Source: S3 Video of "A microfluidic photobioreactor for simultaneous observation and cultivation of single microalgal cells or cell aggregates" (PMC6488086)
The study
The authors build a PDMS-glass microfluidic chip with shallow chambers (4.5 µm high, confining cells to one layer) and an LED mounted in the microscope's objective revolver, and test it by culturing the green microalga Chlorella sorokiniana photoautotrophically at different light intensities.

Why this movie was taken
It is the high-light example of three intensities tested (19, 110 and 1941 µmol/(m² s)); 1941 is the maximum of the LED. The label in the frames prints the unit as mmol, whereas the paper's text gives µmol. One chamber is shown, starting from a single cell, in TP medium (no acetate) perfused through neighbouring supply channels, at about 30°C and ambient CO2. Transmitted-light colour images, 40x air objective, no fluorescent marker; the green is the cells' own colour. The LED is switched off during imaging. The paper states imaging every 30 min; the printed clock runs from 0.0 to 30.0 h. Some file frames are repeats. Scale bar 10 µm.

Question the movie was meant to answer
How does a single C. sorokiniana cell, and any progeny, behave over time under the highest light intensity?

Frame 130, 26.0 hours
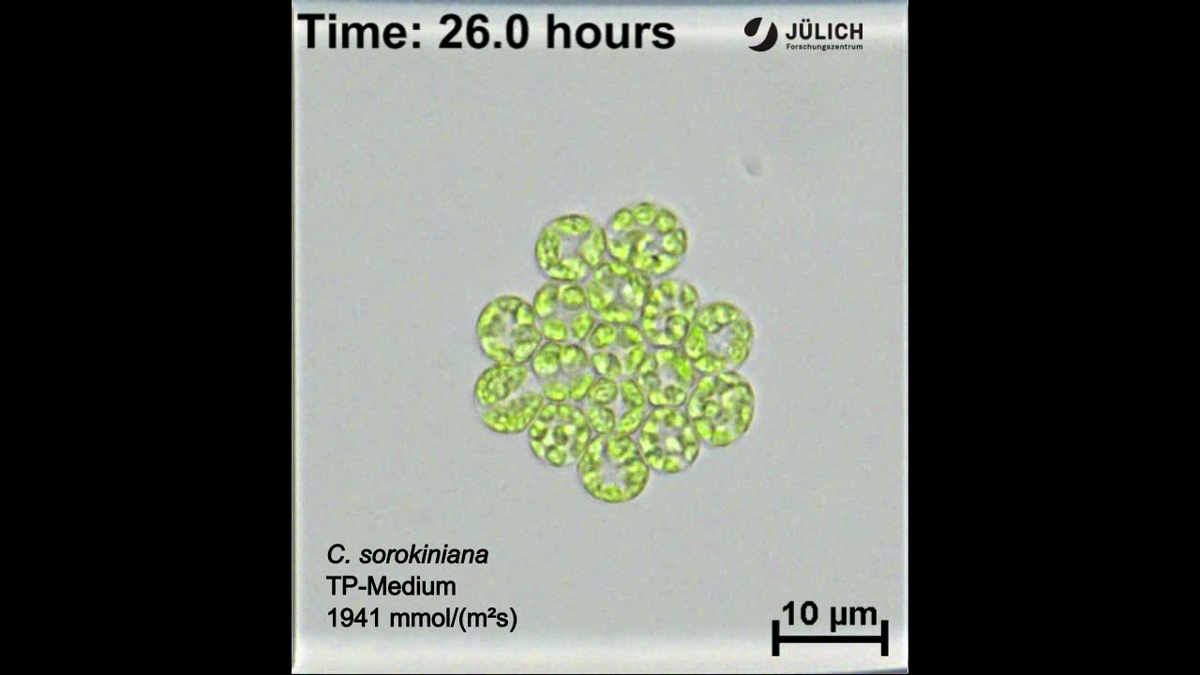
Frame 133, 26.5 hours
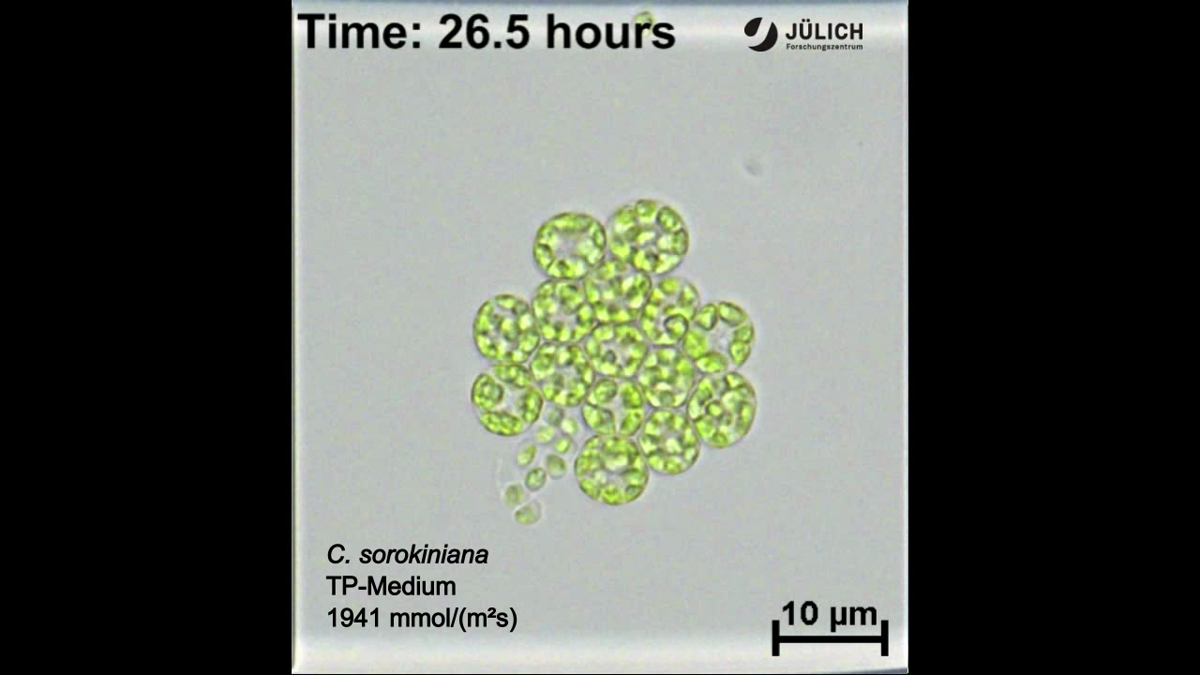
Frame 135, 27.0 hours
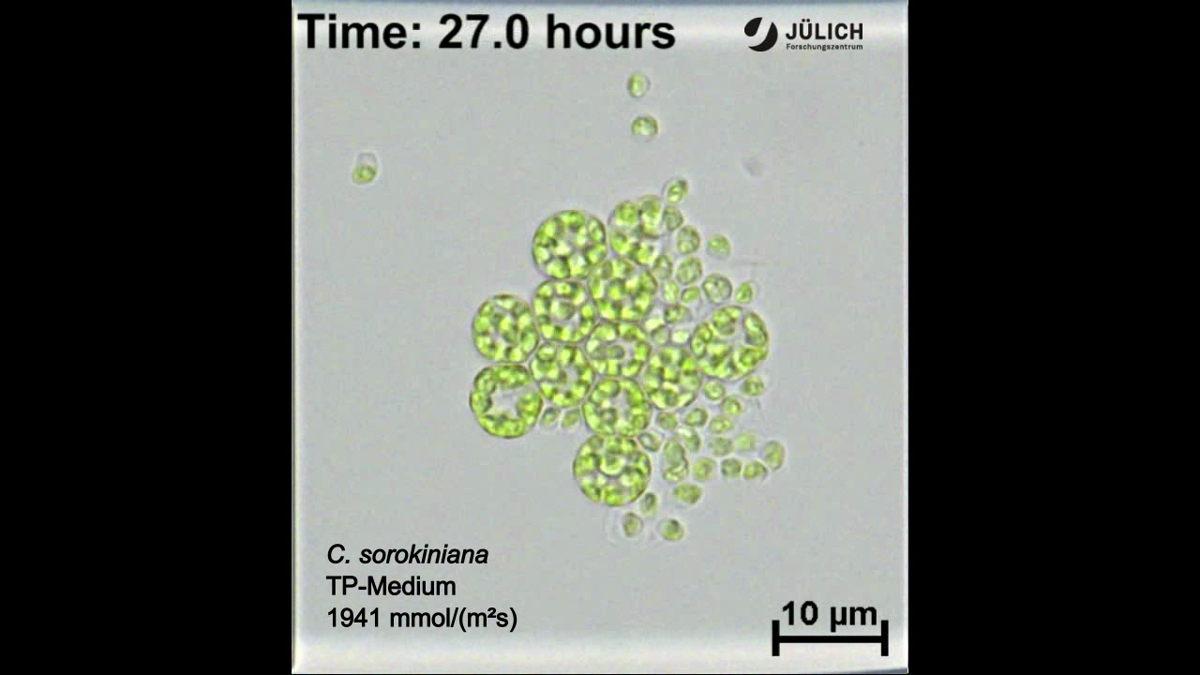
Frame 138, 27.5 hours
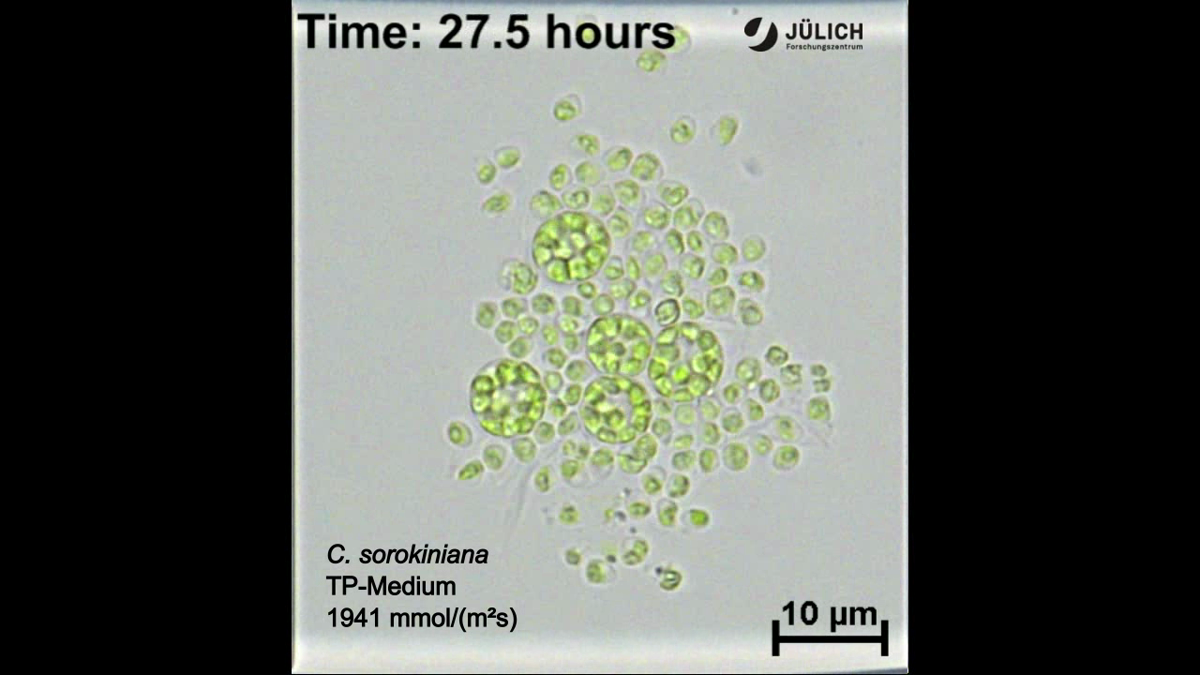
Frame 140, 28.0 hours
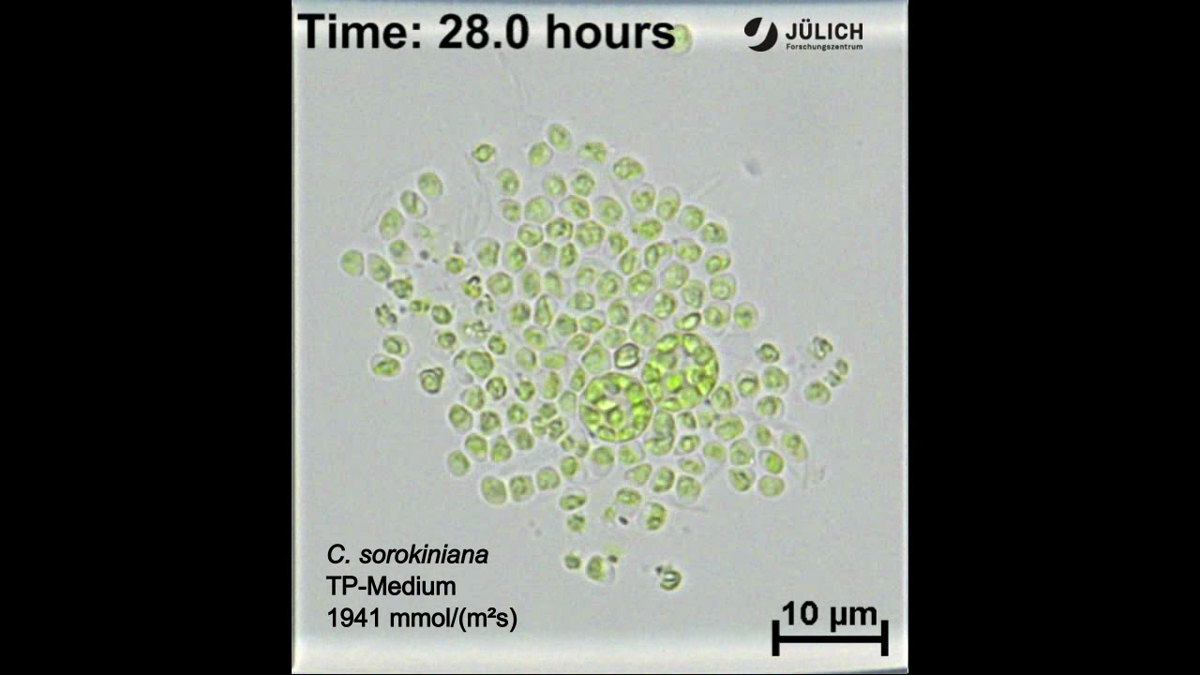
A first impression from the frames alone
The thick-outlined abnormal cell may already be present as a dark-ringed body inside its mother before hatching. Seen: at 26.0 and 26.5 h the upper-right inner mother contains one body with an unusually dark ring at its lower edge. At 27.5 h, after that mother has opened, a thick-outlined, pale-centred cell lies close to the same spot and persists unchanged to 30.0 h. The notes date the abnormality only from 27.5 h. Inference: if these are the same body, the defect arose during cleavage or daughter wall formation, not from hatching damage or later light exposure. Continuity across 27.0 h is uncertain because neighbours moved.

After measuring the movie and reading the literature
Dark-ringed algal body not traceable through hatching
A dark-ringed body inside one dividing alga and a later thick-outlined daughter cell are both real in this one movie, but in the single frame between them none of the measured freed sisters has a dark ring, so the movie does not show that the later cell's oddity began before hatching.

The test this claim needs, following the ringed body through hatching, came out against it. The paper's other movies cannot test it, having at most one small hatching each.

Both ends of the story are real. Before hatching, one inner mother holds a round green body about 2 µm across with a dark rim, traceable from 25.5 h. At 26.5 h its rim is the strongest in 1 of 15 mothers: 68 against 48-57 for the best body in each of the other 14. In an automatic colony-wide ranking it is also first, but barely, 64 against 63. After hatching, one thick-outlined daughter ranks first or second of 118-135 cells in 6 of 6 time points from 27.5 to 30.0 h. It keeps a radius of about 1 µm while the colony's green area grows. It does not stay in place, moving about 8.6 µm, and it is only slightly paler than its neighbours.

The link fails at 27.0 h. The mother is open and 0 of 6 freed cells measured near it has a thick rim; the best candidate is ranked 52nd of 90. A thickened wall should not vanish for one frame, though a tilted or hidden cell could escape. Rims inside mothers are generally stronger and weaken on release. One other brood with strong rims left no strongly rimmed cell nearby after opening, a weak control because one rim may include the mother wall and dying cells lie further out. Low-light daughters in S1 all have dark outlines; that focus explains this is my inference.

Position helps little. Seven of twelve intact mothers opened between 27.0 and 27.5 h, two beside the thick cell's position. The right-hand mother probably moved about 45 px and turned about 40 degrees, a moderate match with one failed control.

What speaks against my reading is the clear outlier status of the ringed body among 15 mothers, its matching radius, and its lying only 18 px from the later cell. I therefore leave continuity at about 30%.

What is seen is two objects in one colony. What made either rim dark, whether a wall defect exists, and whether light caused it are untested. The nearest paper is the source itself, which reports daughters failing under this light without discussing this body or cell; Fig 3C skips the relevant hours. Daughters of a related alga normally build walls inside the mother (PMC8232753). Minute-scale focus stacks with a wall stain would settle the matter.

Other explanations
1. Same object, defect present before hatching (first reader): about 30%. For: the outlier before (1 of 15 mothers) and after (rank 1-2 of 118-135), similar size and place. Against: absent at 27.0 h; inner greenness falls by about a third; neighbours moved. The right-hand mother at 27.0 h (730,342) best matches the one at about (686,361) at 27.5 h, moved about 45 px and turned about 40 degrees (correlation 0.54-0.56; next best 0.35 in a check, 0.47; two stationary controls 0.68-0.73). Moderate only: a control on the same mother from 26.5 to 27.0 h gave 0.42. A variant, included in the 30%: the body became freed cell (718,289), the largest (r 13 px) and among the palest (greenness 31), whose shift of (-50,+20) px would fit the mother's (-45,+16); but its ring is ordinary, and allowing for rotation the prediction lands on another cell, (745,292).
2. Pyrenoid, vacuole or other body unrelated to the thick cell: about 10%. Against: daughter-sized (about 2 µm) and green inside.
3. Compression or noise artefact: about 5%. Against: seen at three separate times.

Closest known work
Nearest: PMC6488086 (source, opened in passages). Same strain, light and colony; reports that some daughters stop growing and die at 1941 µmol/(m2 s). Differs: does not say when in the cycle a defect arises.
PMC8232753 (opened in passages): Parachlorella kessleri daughters form their own calcofluor-stained walls inside the mother. Same: an outlined daughter before hatching is normal. Differs: species; no single odd daughter in the passages read.
PMC11294638 (opened in passages): C. sorokiniana without calcium stalls with unreleased autospores. Differs: whole-brood release failure.
Left as new: only the unproven link of one ringed body to one later cell.

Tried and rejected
A first ring detector mostly found bright gaps between dark bodies and did not reliably rank the visible thick cell; dropped. The replacement ranks that cell 1-2 in 6 of 6 time points. Rotation matching of mothers was only moderately decisive. A crop of the first-generation mother before hatching missed the cell, so that comparison was not made. A control on mothers still intact at 27.5 h gave one usable brood. Cannot be run on this file: tracking through 27.0 h at finer time steps, a focus stack, wall or DNA stains. Sister counts were not attempted because bodies overlap.

